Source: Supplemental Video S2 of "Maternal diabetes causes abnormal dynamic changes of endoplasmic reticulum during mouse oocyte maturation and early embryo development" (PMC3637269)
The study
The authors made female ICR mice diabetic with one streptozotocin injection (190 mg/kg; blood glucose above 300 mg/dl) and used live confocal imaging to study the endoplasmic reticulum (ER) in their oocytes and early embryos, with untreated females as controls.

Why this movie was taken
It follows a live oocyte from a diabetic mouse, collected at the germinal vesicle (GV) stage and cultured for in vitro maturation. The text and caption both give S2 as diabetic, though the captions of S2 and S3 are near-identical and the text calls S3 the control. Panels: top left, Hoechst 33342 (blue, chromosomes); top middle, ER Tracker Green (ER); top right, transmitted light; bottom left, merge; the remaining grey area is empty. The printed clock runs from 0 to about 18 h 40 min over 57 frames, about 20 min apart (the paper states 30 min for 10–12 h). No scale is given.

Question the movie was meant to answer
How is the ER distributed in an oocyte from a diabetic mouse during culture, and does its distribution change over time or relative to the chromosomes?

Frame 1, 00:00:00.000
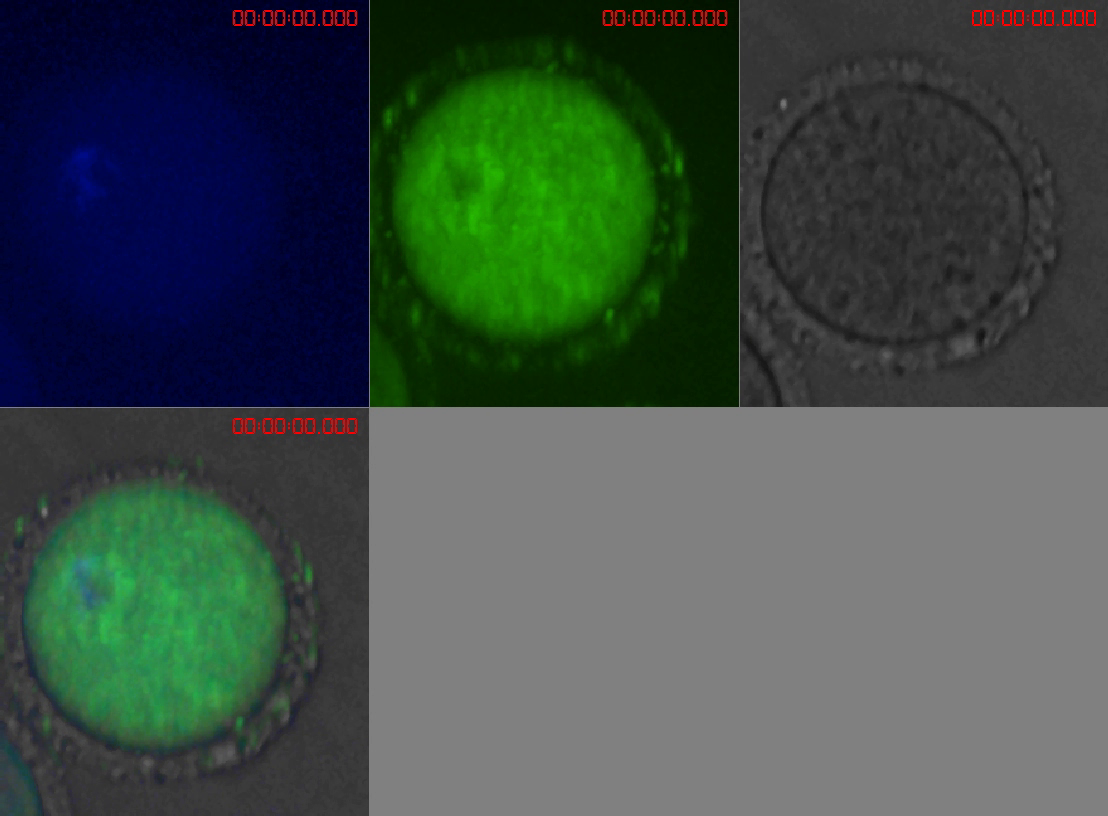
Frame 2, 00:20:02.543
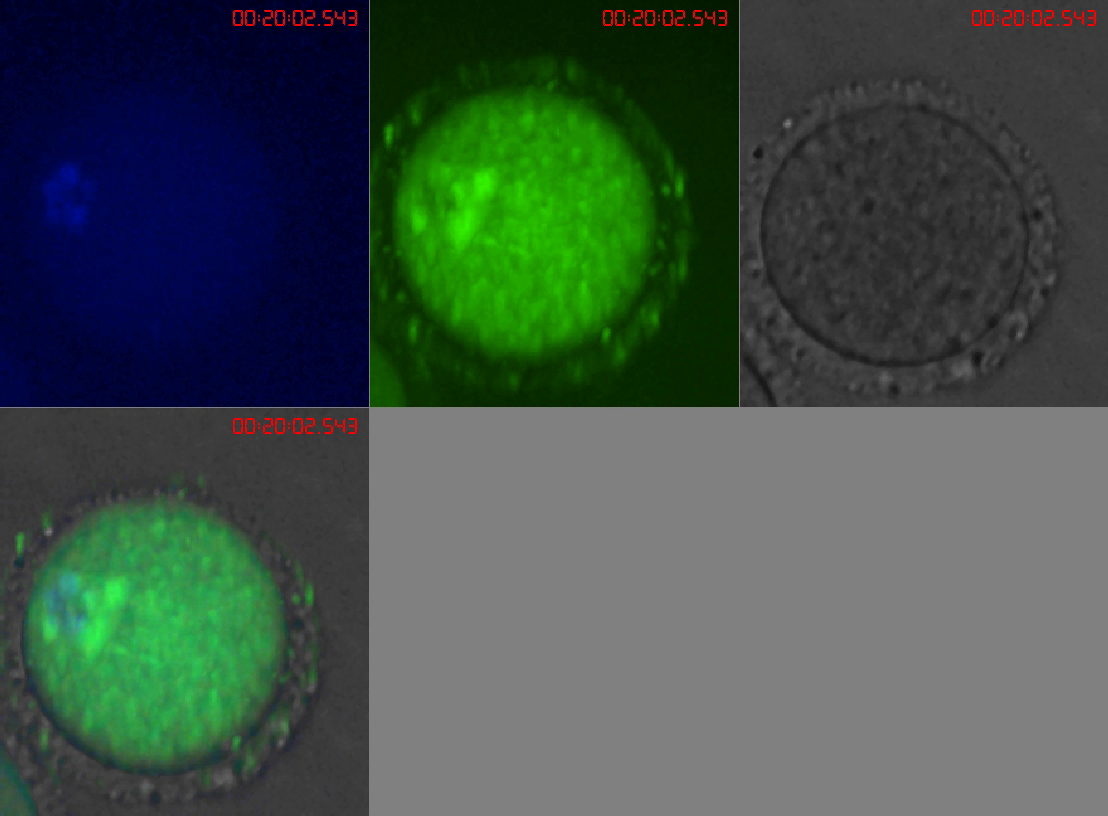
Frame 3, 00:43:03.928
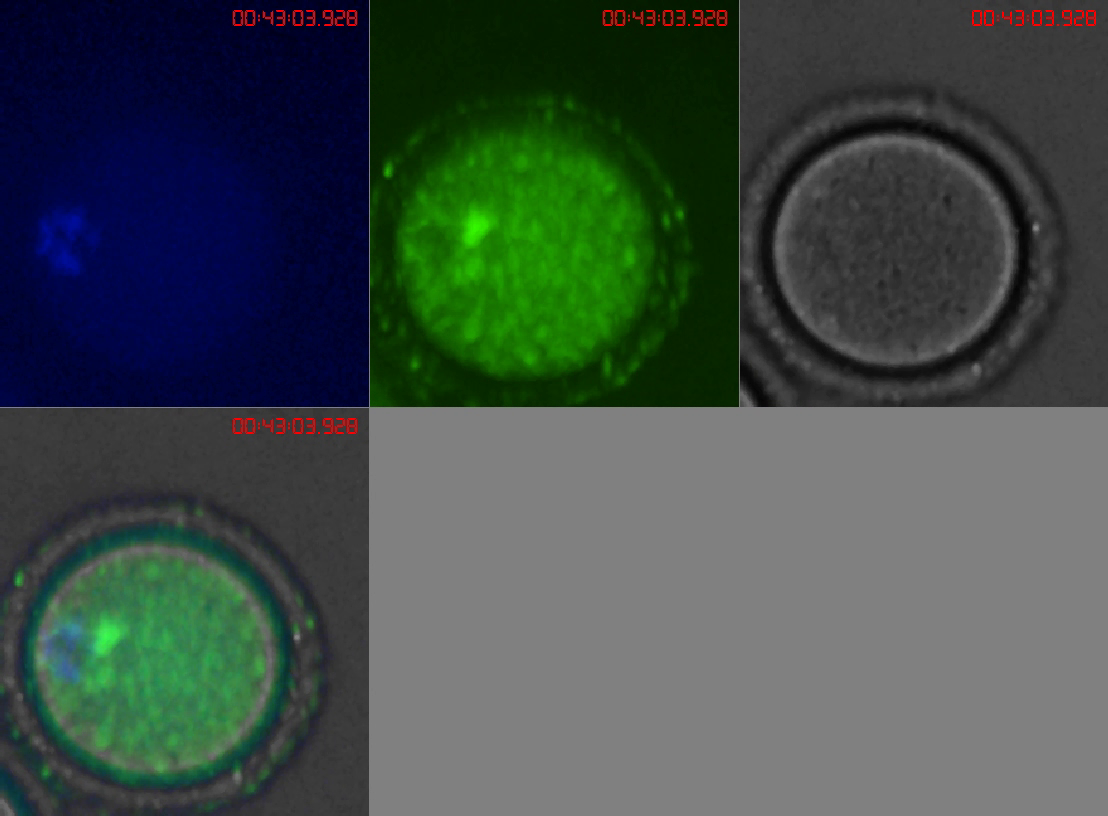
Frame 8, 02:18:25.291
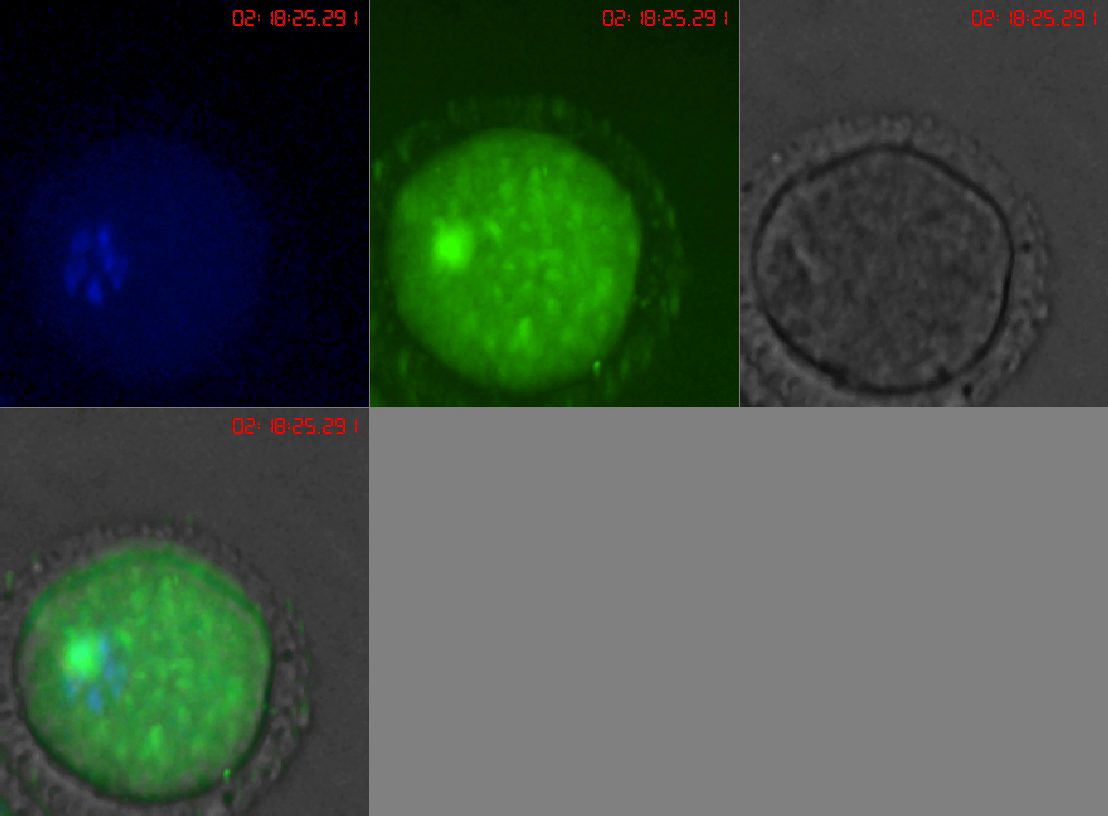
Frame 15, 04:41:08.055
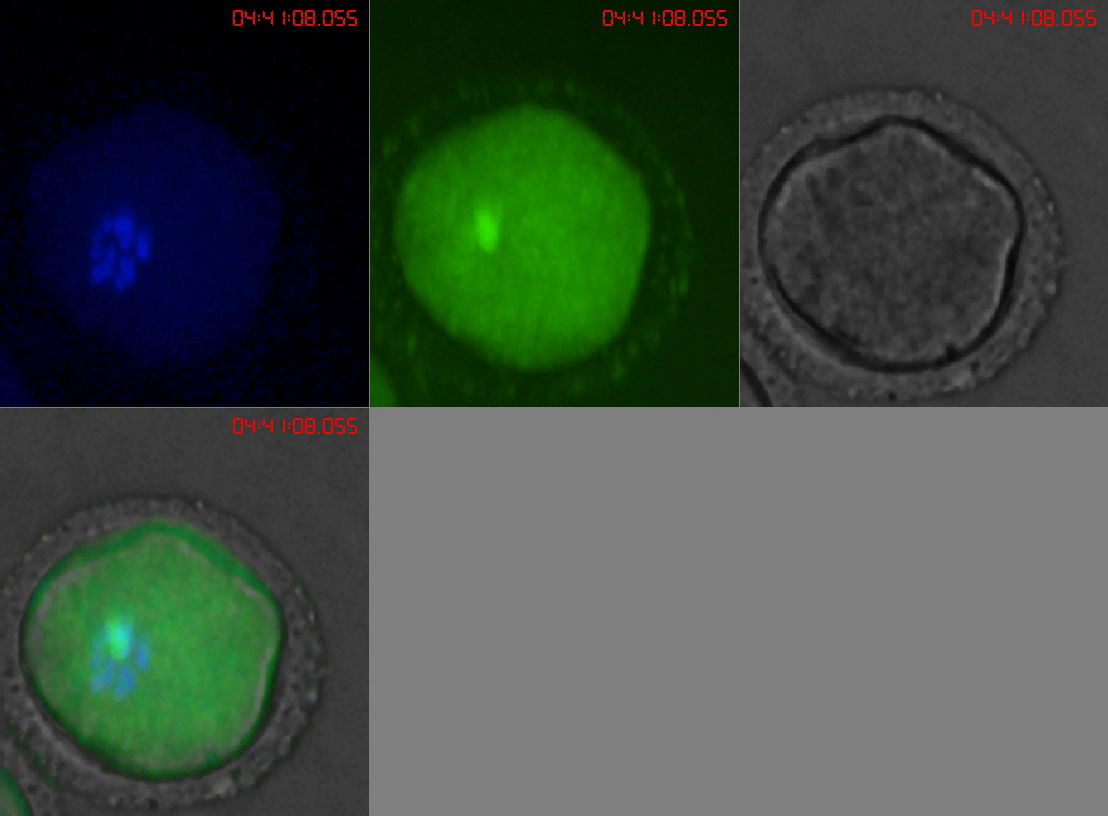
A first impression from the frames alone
ER moves from outside the bivalent cluster to one body overlapping it, and the ER-poor pocket disappears. Seen: at 20 min to 1 h 20 min two or three separate ER patches border an ER-poor pocket that holds the bivalents. By about 2 h there is one mass that overlaps the bivalent rosette, and the pocket is no longer evident. The arrangement is therefore inverted, not just gathered. Established: in mouse oocytes, acentriolar microtubule-organising centres fragment and coalesce after GVBD, chromosomes form a ring-like belt around the early spindle, and dynein moves ER along microtubules. Inference: the ER patches may mark the organising centres and merge with them. That would make ER a live proxy for pole material. A change of section or spindle orientation could also produce part of this.

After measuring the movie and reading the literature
Chromosomes come to overlap an off-centre ER patch
In one maturing egg cell (1 of 1 seen, one image plane), small membrane (ER) patches beside the chromosomes gave way to one bright body overlapping one edge of the chromosome group, more because the chromosomes shifted across the image than because the patch did; whether they really moved or the image plane changed was not tested.

The deciding tests could not be run: there is no z-stack, no second diabetic oocyte going through this stage, and no microtubule or organising-centre marker. All that follows rests on one oocyte in one plane.

After the germinal vesicle breaks down, a mouse oocyte normally gathers ER into a ring around the chromosomes. The first reader saw ER patches beside an ER-poor pocket, then one body overlapping the bivalents.

The change is there in 1 of 1 oocyte. At most 21% of the ER-patch area lay inside the bivalent outline in frames 2-5, and 57-86% in frames 6-10. The direction holds across thresholds, though narrowly at the lowest. The pocket is weaker than stated: it is ER-poor for its position in the cell but not beyond the general variation of the cytoplasm, and the number of patches depends on the threshold.

The description needs correcting. Between frames 5 and 10 the bivalents shift 0.37 cell radius and the ER body about 0.1, in two reference frames. The ER is not fixed, though: at frames 5-7 it supplies over a third of the approach, and later it drifts inward. The body lies over one edge of the rosette, then outside it, and fades by frame 19. Its signal roughly doubles first, so more than merging of the visible patches is involved.

S3, called the control, was recorded in the same run: same clock, same focus jumps at frames 3 and 6, correlated drift. It too has an off-centre patch, and its pocket fills briefly, but a ring follows. Its ER and bivalents shift together, which goes against my first reading and against a general rule. So the full change appears in 0 of 2 other movies; S1 stays at GV and cannot test it.

I favour real chromosome movement at about 50%. A change of section is close behind at about 40%, because a focus jump falls exactly where overlap begins. Overlap lasting about three hours with sharp bivalents argues against section alone. Cause, mechanism and any role of diabetes are untested.

The organising-centre idea is not supported: published organising centres fragment at this stage, whereas these patches reduce to one body that fades.

Figure 2C shows this oocyte with patches near the chromosomes, without discussing the relation; its times disagree with the clock and its panels look out of order. Perichromosomal ER is well known, and the 2007 paper most likely to cover this could not be read. This is a modest lead.

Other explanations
1. Section effect: the plane leaves the middle of an ER shell or cap and cuts its side. About 40%, alone or as a large contributor. FOR: shared focus excursions at frames 3 and 6, smaller and angular cell outline from then on, rising ER excess, and the S3 pocket also fills at frames 8-12, in the same run. AGAINST: overlap to frame 15 with sharp bivalents; S3 shows a ring, not one body.
2. ER patches mark organising centres that coalesce (first reader). About 5%, untestable here. AGAINST: organising centres go from about 3 to 26 near the chromosomes around nuclear breakdown, while patches go from 2-3 to one; the body stays off-centre and fades instead of forming two poles.
3. ER carried onto fixed chromosomes. About 5%. FOR: the 0.10 shift at frames 5-7. AGAINST: the larger bivalent shift.
4. Stage drift or rigid in-plane rotation alone: under 5%. Drift is removed by both reference frames; ER and bivalents move differently.

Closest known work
Nearest opened: PMC3637269 (source), same oocyte, with ER aggregates near the nucleus described. What is left as new: the frame-by-frame relation of the ER body to the bivalents, in 1 oocyte.
PMC4317492 (passages opened): ER forms a circular structure around the chromosome area after nuclear breakdown; a ring, as in S3, not an off-centre body.
PMC11095938 (passages opened): ER around the spindle, extra clusters after FMNL2 knockdown; fixed times.
PMC6959240 (passages opened): ER-like vesicles in a layer outside the spindle.
PMC4501430 (passages opened): organising centres fragment; no ER found in the passages read.
PMC4814827 (passages opened): ER disorganised after Rab6a loss.
PMC2644288 (passages opened): single cortical ER exit-site cluster in pig oocytes before GVBD, without gamma-tubulin.
PMC5051731 (abstract only): organising centres converge on chromosomes.
Not readable: FitzHarris, Marangos and Carroll 2007, Dev Biol 305:133 (title only), probably the closest, so novelty is not settled; PMC3699109.

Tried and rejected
Withdrawn: 'S3 has a fixed ER patch too' (a check circle fits, residual 4-14 px); transmitted-light registration shows ER and bivalents shifting together up to frame 10. S3 peak positions at frames 15, 17 and 18 jump to another spot and were not used.
Automatic bivalent detection without a hand-placed region caught only part of the rosette; replaced by a region-guided hull. First S3 segmentation merged neighbours and gave a meaningless drift correlation; registration gave 0.90 and 0.72, so S2 and S3 share drift.
Against the observation: pocket depth not beyond the general random range; patch count depends on threshold.
Nine searches found no paper describing this sequence; this is weak, since the 2007 paper was not readable.

